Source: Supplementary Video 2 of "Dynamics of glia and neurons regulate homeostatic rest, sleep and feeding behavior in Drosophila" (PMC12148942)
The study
The authors use two-photon calcium imaging over days in head-fixed female Drosophila walking on an air-supported ball in virtual reality, and ask how brain glia and sleep-related neurons behave during activity, rest, sleep and feeding.

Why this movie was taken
It is one of six example long recordings (fly 2) of ensheathing glia expressing the calcium indicator jGCaMP8m (56F03-GAL4), imaged in the ellipsoid body (EB) and fan-shaped body (FB). Left: raw fluorescence in false colour, each image a 1 s average (60 frames) recorded about once a minute; the surrounding arc (blue by day, grey by night) gives the stripe's orientation relative to the fly, whose head points up. Right: side view of the fly, with an automatically classified behaviour label. Bottom, against time: velocity (mm/s), seven behaviour classes including feeding, and ΔF/F (EB green, FB blue); the lighting cycle is 12 h light, 12 h dark. An automated feeder delivered food, typically every 4 h for 2 min. The clock runs from 0 to about 49 h. No scale bar.

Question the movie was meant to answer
How, if at all, does ensheathing glia calcium in the EB and FB vary over time and with the fly's behaviour?

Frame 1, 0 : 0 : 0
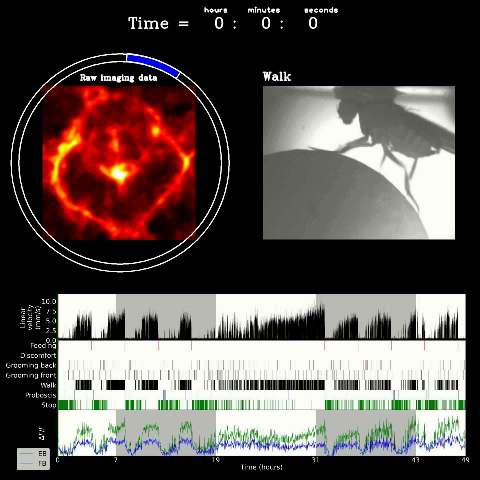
Ensheathing glia line the borders of the fly brain's neuropils, separating synaptic regions from neighbouring compartments and tracts. Here they outline central complex compartments: their jGCaMP8m signal is strongest in a sheath around darker neuropil and in a midline patch, probably where glial processes crowd between the EB and FB. Because raw brightness also reflects how much glial membrane and indicator lie in the plane, these bright seams alone do not mean high calcium.

The EB and FB contain circuits for heading, navigation and sleep control. In other work, ensheathing glia have been linked to sleep regulation, transmitter uptake and metabolic support. Their calcium could therefore follow movement moment by moment, accumulate with time awake, or respond to feeding or the light cycle. Two days of scheduled meals, light and darkness allow these to be compared.

The fly begins in the light phase, upright with its legs on the ball, and is classified as walking, but the opening hours are mostly stops with little velocity. The full-length traces, already plotted, show glial ΔF/F starting at an intermediate level and soon sinking to its floor in both regions. Overall, calcium is higher during sustained walking, with larger swings in the EB, and falls after the feeding marks as the fly stops. That association does not yet separate satiety from inactivity as the cause.

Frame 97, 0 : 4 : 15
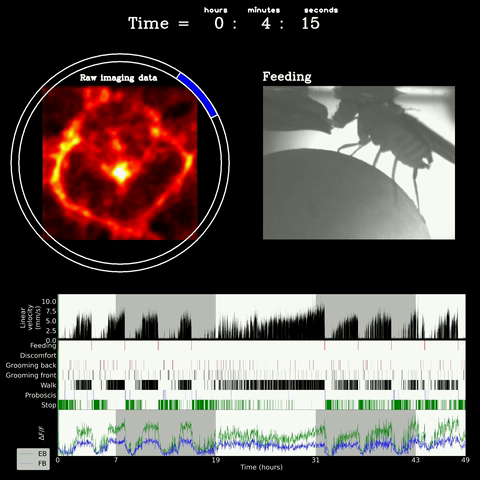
The fly goes from active walking to a meal, while its ensheathing glia show no clear calcium response. Through the first minutes it is repeatedly classified as walking, and the stripe moves from ahead to its left and behind, so its heading is probably changing through turning. In other work, EB compass neurons shift their activity bump with heading; here no patch of glial signal travels with the stripe. The sheath and midline patch keep nearly the same pattern, with only small fluctuations, so these glia do not appear to encode heading in this plane.

By 4 min 15 s the feeder is at the mouthparts and the fly is feeding. Any effect of taste or swallowing on glial calcium is too small to distinguish here. This meal also refines the earlier note: the long opening stop with low ΔF/F follows walking and then food, so it may be post-meal rest. Satiety and inactivity remain confounded.

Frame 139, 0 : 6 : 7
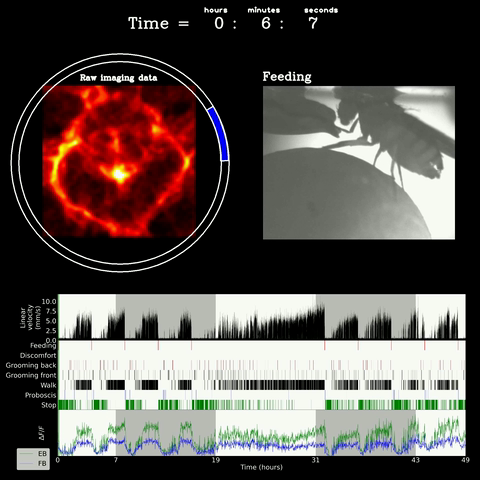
The fly keeps feeding for nearly two minutes, and its ensheathing glia show at most a small drop in signal. Its mouthparts stay at the feeder while a foreleg is raised toward it, and the stripe only drifts back and forth in its right front quadrant, probably because the legs still nudge the ball. The abdomen looks longer and fuller by the end, consistent with food filling the crop and gut, although a change in posture could contribute.

The sheath and midline patch keep their pattern, but averaged over the EB and FB the glial signal is some 5–9% lower than during the walk before. The image also becomes sharper and the EB outline clearer once walking stops shaking the brain, so a change of imaging plane explains this at least as well as a fall in calcium.

Ingestion therefore produces no large immediate response. If this meal does lower glial calcium, most of the drop must develop later, perhaps through slower nutrient or satiety signals, or simply because the fly stops walking.

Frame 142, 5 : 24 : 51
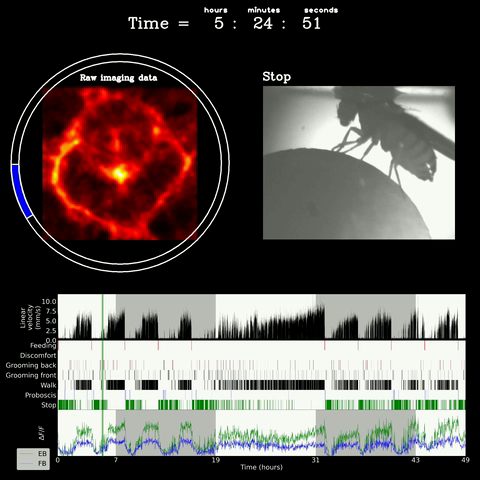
The fly has completed a cycle of rest, activity, meal and renewed rest, and its ensheathing glia followed over tens of minutes. The plotted traces show calcium sinking from its starting level to the floor within roughly a quarter to half an hour of the first meal, then climbing in both regions as walking took over at about 2 h and staying high until food arrived near 4 h, with the larger swing in the EB. Walking ended abruptly around that meal, but calcium fell gradually to a trough about forty minutes later. This supports a delayed post-meal drop, seen twice now, without separating satiety from rest.

Now the fly stands still with its feet on the ball, and the sheath and midline patch are dimmer than at the first meal, though focus could contribute. In the traces, EB calcium is already recovering, after only one short walking bout near 5 h and before sustained walking resumes, so movement alone may not set it. The glia may integrate neural activity or metabolic demand and recover during rest. Some of this stillness may be sleep, but the "Stop" label cannot show that.

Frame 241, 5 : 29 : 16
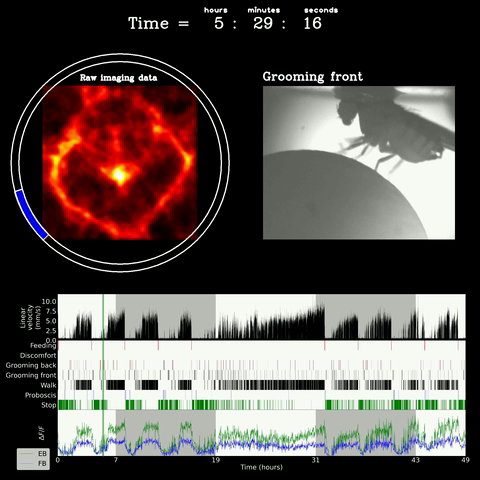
The fly shifts from quiet standing to grooming, and its ensheathing glia show no distinct calcium response to the grooming. In the first half minute, all parts of the glial pattern brighten together by roughly 8% while the fly stays scored as "Stop"; the image is no sharper, so this could be calcium already recovering at rest. The stripe holds nearly steady on its left between about 5:25:40 and 5:27, and a single moment at 5:26:51 is scored as back grooming. By 5:27:48 the stripe lies further behind and the legs have been repositioned, so the fly nudged the ball while still mostly scored as "Stop". By 5:29:16 its forelegs are blurred beneath the thorax, as expected for rapid rubbing. With these adjustments, this stretch is not five unbroken minutes of immobility, the usual criterion for fly sleep, so it looks more like quiet wakefulness.

The midline patch may be slightly brighter and the upper EB outline fainter at the end, but the image also blurs, which fits a small brain movement better than a calcium rise. In other work, antennal grooming can be driven by a chain of mechanosensory, brain and descending neurons (PMC4599031), so a short bout may place little demand on the central complex. Calcium that builds over tens of minutes would also hardly register it.

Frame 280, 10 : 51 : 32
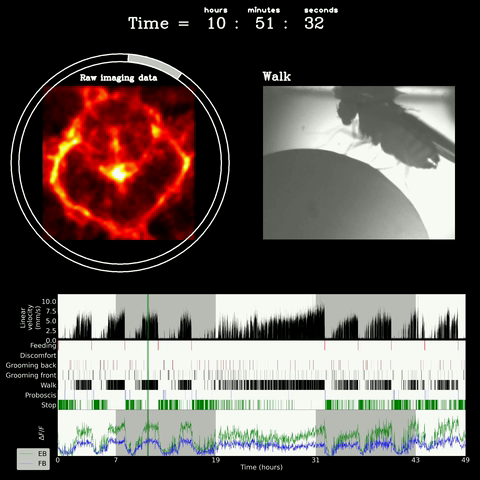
The fly has run a second activity, meal and rest cycle, and its ensheathing glia have followed it across the light-dark transition. Just after 5:29 it alternates grooming, brief steps and stops, which supports the earlier reading of quiet wakefulness, and from about 5:30 the whole glial pattern is some 6–8% brighter, as if calcium were rising with this arousal. The traces then show sustained walking from about 6 h, with EB calcium stepping up at that point and staying high until the meal near 8 h, a fall to a trough within about an hour, and recovery between about 9.5 and 10.5 h as walking resumes. FB calcium follows with a smaller swing.

Calcium and walking both continue past lights-off at 7 h without an obvious step, so darkness alone does not set the glial level. Now, at night, the fly's legs are blurred by walking, and the sheath, midline stalk and the patch between EB and FB are roughly 10–20% brighter than in the 5:25 rest, agreeing with the high ΔF/F.

The roughly four-hour repeat matches the feeding schedule. Hunger may drive the renewed, faster walking, while glial calcium probably reflects the resulting neural or metabolic load; a direct nutrient effect remains possible.

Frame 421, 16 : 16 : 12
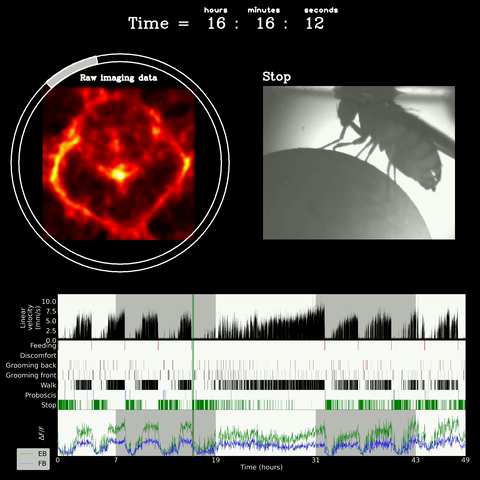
The fly has finished two more meals and is about a quarter of an hour into rest after the second, as its ensheathing glia lose calcium. First, at about 10:55:30–10:56:40, it breaks off walking for a minute of stopping and front grooming. The glial signal dips by roughly 5–10% across the EB, FB and midline patch, then returns to its walking level as walking resumes, with no visible shift or blur. This is larger than the scatter of the preceding walking minutes, so part of the calcium may follow activity within a minute, although one pause is thin evidence and the pattern otherwise stays bright. The traces then show a fall after the meal near 12 h, recovery by about 15 h with renewed walking, and another decline beginning after the meal near 16 h.

Now the fly stands with a clearly distended abdomen, and the midline stalk, patch and much of the sheath are nearly a fifth dimmer in an otherwise unchanged pattern, which fits falling calcium. Recovery after the 12 h meal argues against simple bleaching, and because that whole cycle ran in darkness, light changes cannot drive it.

The deep, slow fall probably reflects a clearing neural or metabolic load. Gut distension or nutrient signals could promote rest, or act on glia directly; meal and prolonged inactivity still coincide.

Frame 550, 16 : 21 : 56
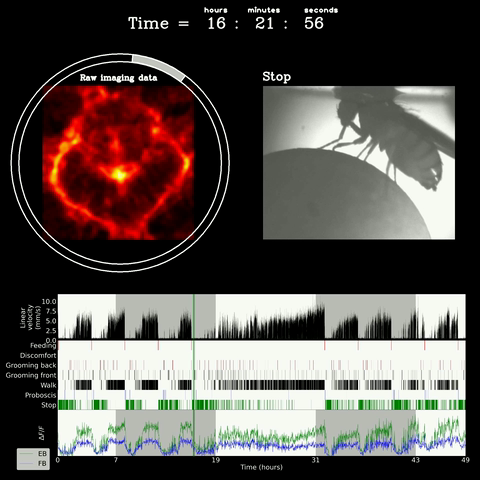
The fly stays in quiet post-meal rest at night, and its ensheathing glia seem to continue their slow loss of calcium. Its planted feet, lowered head and full abdomen barely change, and each sampled moment is scored "Stop". The EB, FB, midline patch and both lateral sheaths hold or slip only slightly for most of this time and end about 5–10% dimmer by 16:21:56, without loss of sharpness. This fits the declining ΔF/F traces, but is small enough that focus or image-to-image scatter could contribute. A decline this slow suggests gradual clearance of calcium or of the signals sustaining it, rather than only a switch that turns off when walking stops.

The stripe hardly moves until about 16:20, then drifts over about two minutes from the fly's left front to its right front without an obvious change of stance. The legs probably nudged the ball, or let it drift as muscle tone relaxed. No glial flash or travelling patch accompanies this shift. The fly may be drowsy or asleep, but stillness alone, without an arousal test, cannot show which.

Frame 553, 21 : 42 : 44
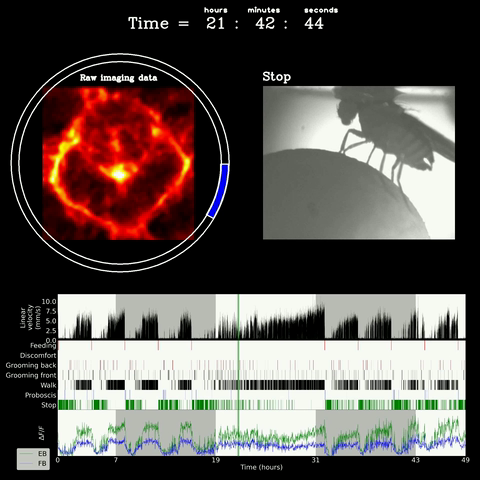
The fly has come out of its post-meal rest, and its ensheathing glia have regained calcium and held it. The traces stay low for about two hours after the 16 h meal, then creep up unevenly: EB ΔF/F jumps with a burst of walking just before lights-on at 19 h, drops back as the fly stops, and rises again to a lasting higher level within the next half hour as walking returns, with the FB following. Morning light may have helped end this longer trough, but the recovery was already starting in darkness, and the back-and-forth ties it more closely to activity or arousal.

No meal is marked near 20 h, and calcium shows no deep post-meal-like drop. This argues against a four-hour internal rhythm and suggests that food, or the rest that follows it, is needed for the deep fall. The fly's abdomen is now much slimmer, consistent with an emptying gut, and hunger probably sustains its intermittent walking.

At this moment the fly is stopped on extended legs, yet its sheath and midline patch are brighter than during the post-meal rest. Brief pauses therefore do not return the glia to their trough, consistent with a slow component that outlasts each bout.

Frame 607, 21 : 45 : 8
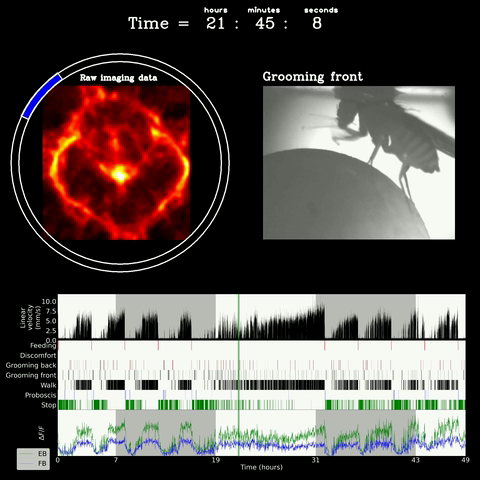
The fly is awake and restless, switching between stopping, stepping and grooming within about two and a half minutes, while its ensheathing glia stay in the elevated range they had already regained. The stripe jumps from its right rear to its left front, then to its right front and back, so the fly makes large turns. It then steadies as the forelegs leave the ball and rub in front of the head.

No bright patch follows the turns. The EB and midline patch are about 5% brighter during the steps than at the opening stop, then roughly 10% dimmer once the fly settles into stopping and grooming. The tissue also shifts sideways at that moment and one lateral sheath fades much more than the other, so brain movement explains part of the fall. The direction nevertheless matches the dip during the pause at 10:55, when nothing shifted.

Grooming at 5:29 occurred with glial calcium low; here it occurs with calcium high. The momentary action therefore makes at most a small difference to a level set over a longer time. The plot marks no meal between about 16 and 32 h, so hunger may be sustaining this wakefulness.

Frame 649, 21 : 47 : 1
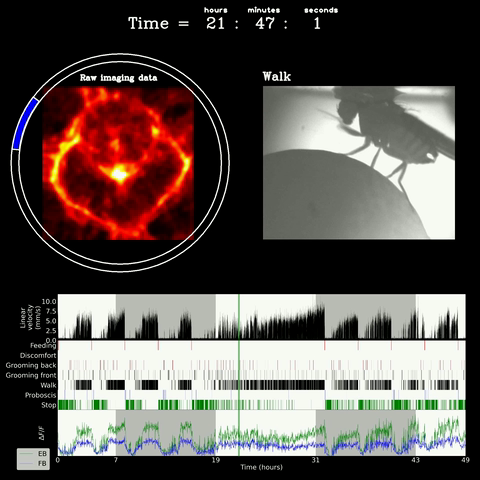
The fly finishes a grooming bout of more than a minute and a half and returns to walking, while its ensheathing glia stay in their elevated range. The forelegs first work together in front of the head, are drawn in against it around 21:46, then reach forward again by 21:46:45. This fits a mix of head sweeps and leg rubbing, which in other work alternate about every two seconds (PMC8694699), faster than these samples can follow. The middle and hind legs keep hold of the ball, so the stripe only wavers at the fly's left front.

By 21:47:01 the forelegs are back on the ball and the fly is scored as walking. The midline patch and sheath keep their pattern. The signal is lowest early in grooming, partly regains brightness as the tissue shifts back, and is some 5–7% higher in the image that spans the return to walking. That last step comes without displacement or blur, so calcium may rise slightly within the first half minute of movement. It is small beside the post-meal swings, and similar scatter could mimic it, so most of the glial level still outlasts single bouts.

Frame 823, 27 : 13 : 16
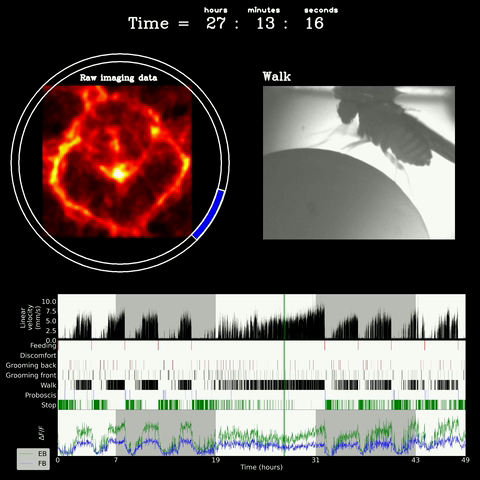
The unfed fly moves into nearly unbroken walking, yet its ensheathing glia do not gain calcium in step. Between about 22 and 27 h, walking bouts lengthen, stops become rare and peak velocity creeps upward, while EB ΔF/F stays level at first and then drifts slightly lower; the FB drifts down too, by a smaller amount. Around 27:08–27:13 the fly walks at nearly every sampled moment, with only momentary grooming and stopping before about 27:10, and the stripe swings all around it, so it is turning as it walks, but the sheath and midline patch keep their pattern.

This weakens the earlier suggestion that glial level simply reflects preceding hours of activity: a plain running total should have kept climbing. Uptake may balance clearance, or prolonged fasting or time of day may dampen the response. Bleaching is a poor explanation, because the traces reach higher values later.

Hunger probably drives this persistent, foraging-like walking. Without a meal or long rest, calcium stays well above its post-meal troughs, so the two remain confounded.

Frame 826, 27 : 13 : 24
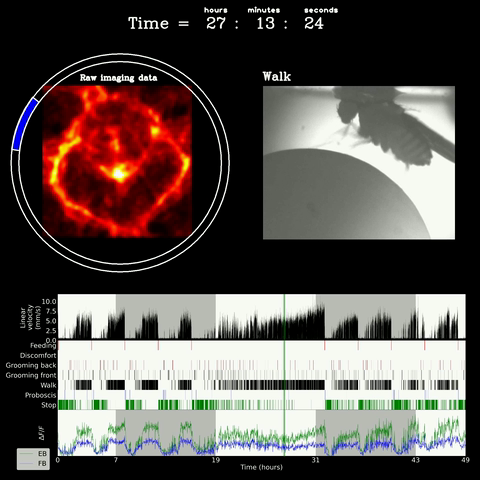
The fly keeps walking and turns through roughly half a circle within 8 seconds: the stripe passes from its right rear to its left front while its legs stay blurred and the behaviour label remains "Walk". A swing that fast is an ordinary turn for a walking fly, and probably part of the restless, hunger-driven search already under way; the two sampled moments cannot show which way it turned, or whether it did so in one sweep.

The ensheathing glia cannot be judged over this turn. Their pattern is the same down to fine detail, and with one image recorded about every minute, this is most likely the same calcium sample held on screen rather than evidence of steady calcium.

This also tempers earlier notes: the absence of a glial flash or travelling patch during turns applies only to the sampled seconds, so brief transients between samples remain possible. The slow, hours-long changes are unaffected.

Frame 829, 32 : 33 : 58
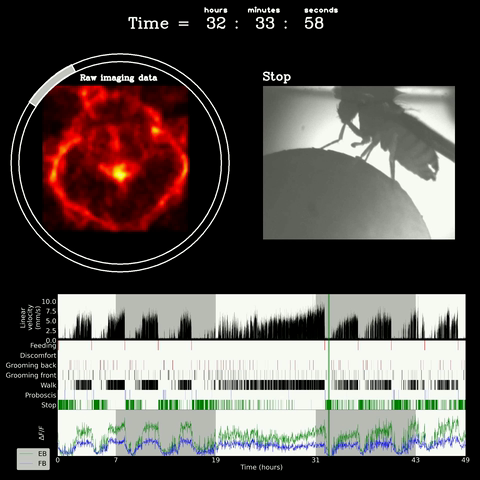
The fly has ended its roughly 16-hour fast with a meal, and half an hour later it stands at rest while its ensheathing glia lose calcium. In the traces, walking speeds up until about 32 h, continuing past lights-off at 31 h, and EB ΔF/F climbs modestly with it. Both then fall around the meal, calcium dropping steeply toward a trough, with the smaller swing again in the FB.

The midline patch, stalk and sheath have dimmed across the field, fitting the traces although focus could contribute. The fly's feet are planted, and its abdomen is fuller and paler, consistent with a newly filled gut.

Prolonged fasting and walking therefore did not prevent a rapid calcium fall after food. If glial calcium were an hours-long store of waking load, it should probably have taken longer to clear; instead, current arousal or nutritional state may maintain it. Satiety may release the fly from foraging and let the glia recover, but rest and nutrient signals still coincide.

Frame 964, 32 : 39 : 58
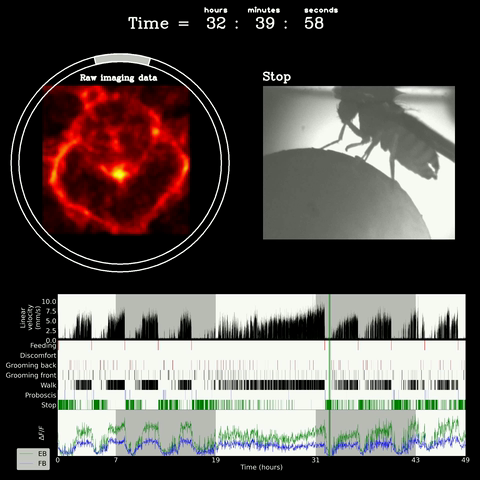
The fly is in quiet post-meal rest broken by grooming, and its ensheathing glia stay near their calcium trough. It is scored "Stop" at each sampled moment except 32:37:02, when it grooms its back, which flies do with the hind legs. The stripe drifts slowly from its left front to straight ahead, then wavers around that heading, so the legs probably nudge the ball or relax against it. Grooming makes six minutes of unbroken sleep unlikely, though dozing on either side remains possible.

The sheath and midline patch change no more than between neighbouring samples. Low glial calcium therefore does not require complete immobility, and a brief grooming bout does not visibly restore it.

In the plotted record, stopping dominates for less than about an hour after this meal, shorter than after the 12 h and 16 h meals. The long preceding wakefulness thus brings no obviously prolonged rest, which fits a low state governed more by feeding or current arousal than by accumulated sleep need, although meal size is unknown.

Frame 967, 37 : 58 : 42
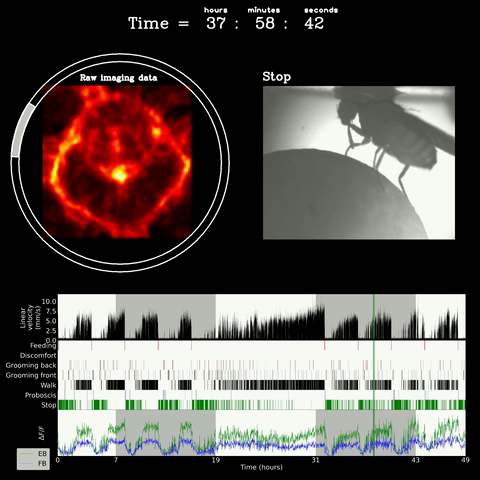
The fly has gone from one post-meal rest through a full bout of activity, another meal and a second rest, and its ensheathing glia have regained calcium again. In the traces, walking resumes at about 33 h and speeds up until the meal near 36 h, as EB ΔF/F climbs with it. Both then drop sharply, and EB calcium is already well on its way back up within two hours. The FB follows with a smaller swing.

At this moment the fly is merely stopped, with a foreleg drawn up, yet the midline patch, stalk and both lateral sheaths are brighter than in the earlier trough. Long stops are still mixed with returning walking, so the glia are again recovering before walking is sustained.

The post-meal trough looks similarly deep after about three hours of mostly active time as after the 16-hour fast. This supports a level set by current arousal or nutritional state, rather than accumulated wakefulness. The whole cycle ran in darkness, and the return of regular meals brought back the roughly four-hour rhythm, as if feeding paces it.

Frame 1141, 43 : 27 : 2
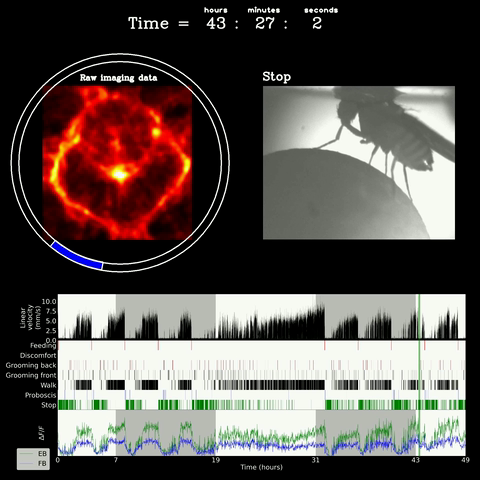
The fly has passed through another meal and rest and come into its second morning, and its ensheathing glia have again lost and regained calcium. Just after 37:58 it grooms with its forelegs, stops, and by about 38:04 is walking in bouts, while the glia keep their level within a few percent. In the traces, calcium falls around the meal near 40 h and climbs steeply by about 43 h as walking returns, again more in the EB.

Soon after lights-on, walking is interrupted before the next meal, near 44 h. At 43:25–43:27 the fly is stopped; its stripe moves from right rear to left rear, so it probably turned or nudged the ball between samples. The sheath and midline patch remain bright, but the plotted EB calcium peaked around lights-on and is already slipping as walking lapses, before food arrives. A meal is therefore not required for every decline, and reduced arousal or activity can contribute.

Around 19 h, calcium and walking rose across lights-on; here walking lapses instead, so light has no consistent effect.

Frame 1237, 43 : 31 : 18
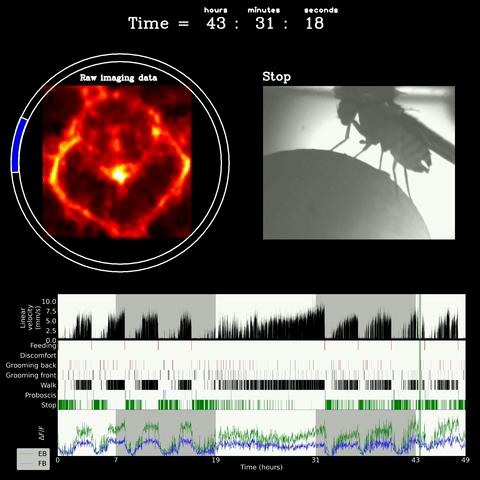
The fly stays in restless, quiet wakefulness before its next meal, and its ensheathing glia show no clear calcium change. Most sampled moments are scored "Stop", but it steps briefly around 43:28:50 and again near 43:30:46. With these steps the stripe moves from its left rear to its right side by 43:29:10, then back behind it and on to its left by 43:31:18, and the fore- and middle legs are repositioned on the ball. This is not four unbroken minutes of sleep.

The midline patch and both lateral sheaths remain bright, varying by only about 1–2% from image to image, and neither the short steps nor the stripe's movement leaves a mark on them. The pre-meal fall in the EB trace is not visible here. It must develop over longer than these few minutes, as expected if glial calcium follows slowly changing arousal or metabolic demand rather than each step or postural adjustment.

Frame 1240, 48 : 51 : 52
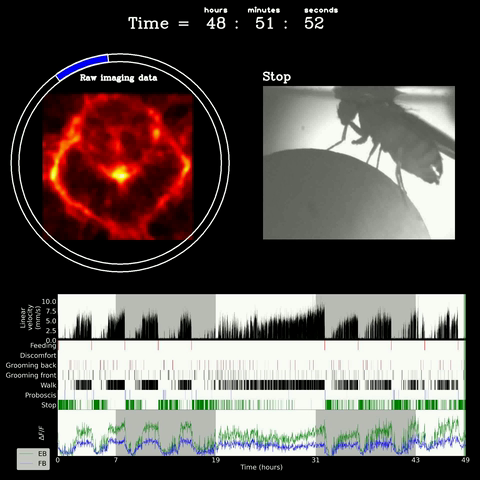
The fly has completed one more meal, rest, activity and meal cycle, and about three quarters of an hour after the last meal its ensheathing glia have lost calcium again. In the traces, EB calcium first drops to roughly half its lights-on peak by about 43.7 h as walking lapses, and partly rebounds by 44 h, all before food. A lapse in activity can therefore lower glial calcium by itself. Then it falls to a trough after the meal near 44 h, climbs over the next few hours as walking returns, and stays mostly high until food comes near 48 h. Walking stops and calcium falls again, with a smaller swing in the FB. The fly now stands still with a clearly distended abdomen, and its midline patch and much of the sheath are dimmer than before the 44 h meal, although a small tissue shift may contribute.

The last peak matches the highest earlier ones, so bleaching or failing health does not explain the declines. This cycle ran entirely in light, others entirely in darkness, so neither is required. Slow glial calcium probably follows arousal or metabolic demand, which a meal lowers. Fully separating satiety from inactivity would need longer rest without food, or enforced walking after it.

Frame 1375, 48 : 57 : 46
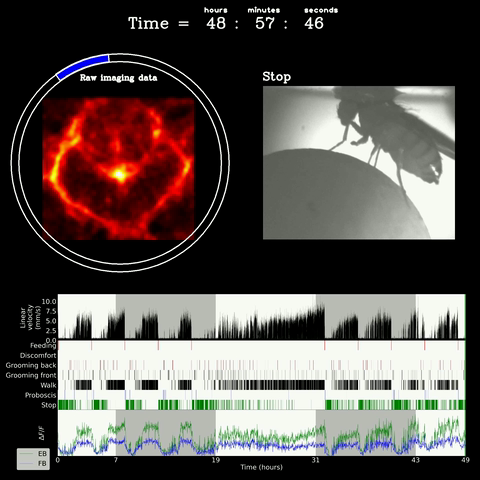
The fly remains in quiet post-meal rest, perhaps asleep, and its ensheathing glia stay at a low level, with at most the start of a recovery. Every sampled moment is scored "Stop", and the legs keep nearly the same stance beneath a still-distended abdomen. The stripe wanders only within the left front, toward straight ahead and back, as if the legs slowly yield against the ball. Unlike the restless stop before the 44 h meal, this stretch could meet the five-minute immobility criterion for fly sleep, although brief movements between samples cannot be excluded.

The EB, FB and midline patch are together about 5% brighter in the last two minutes than in the first, without a gain in sharpness, and the EB trace also edges up from its low near 48.5 h. Calcium may therefore have passed its minimum and begun to rise while the fly is still motionless, as it seemed to near 5.4 h, but a change this small could also be a slight shift of plane. Rest thus accompanies low glial calcium again, but with food just eaten, satiety and inactivity remain unseparated in this rest as the recording ends.

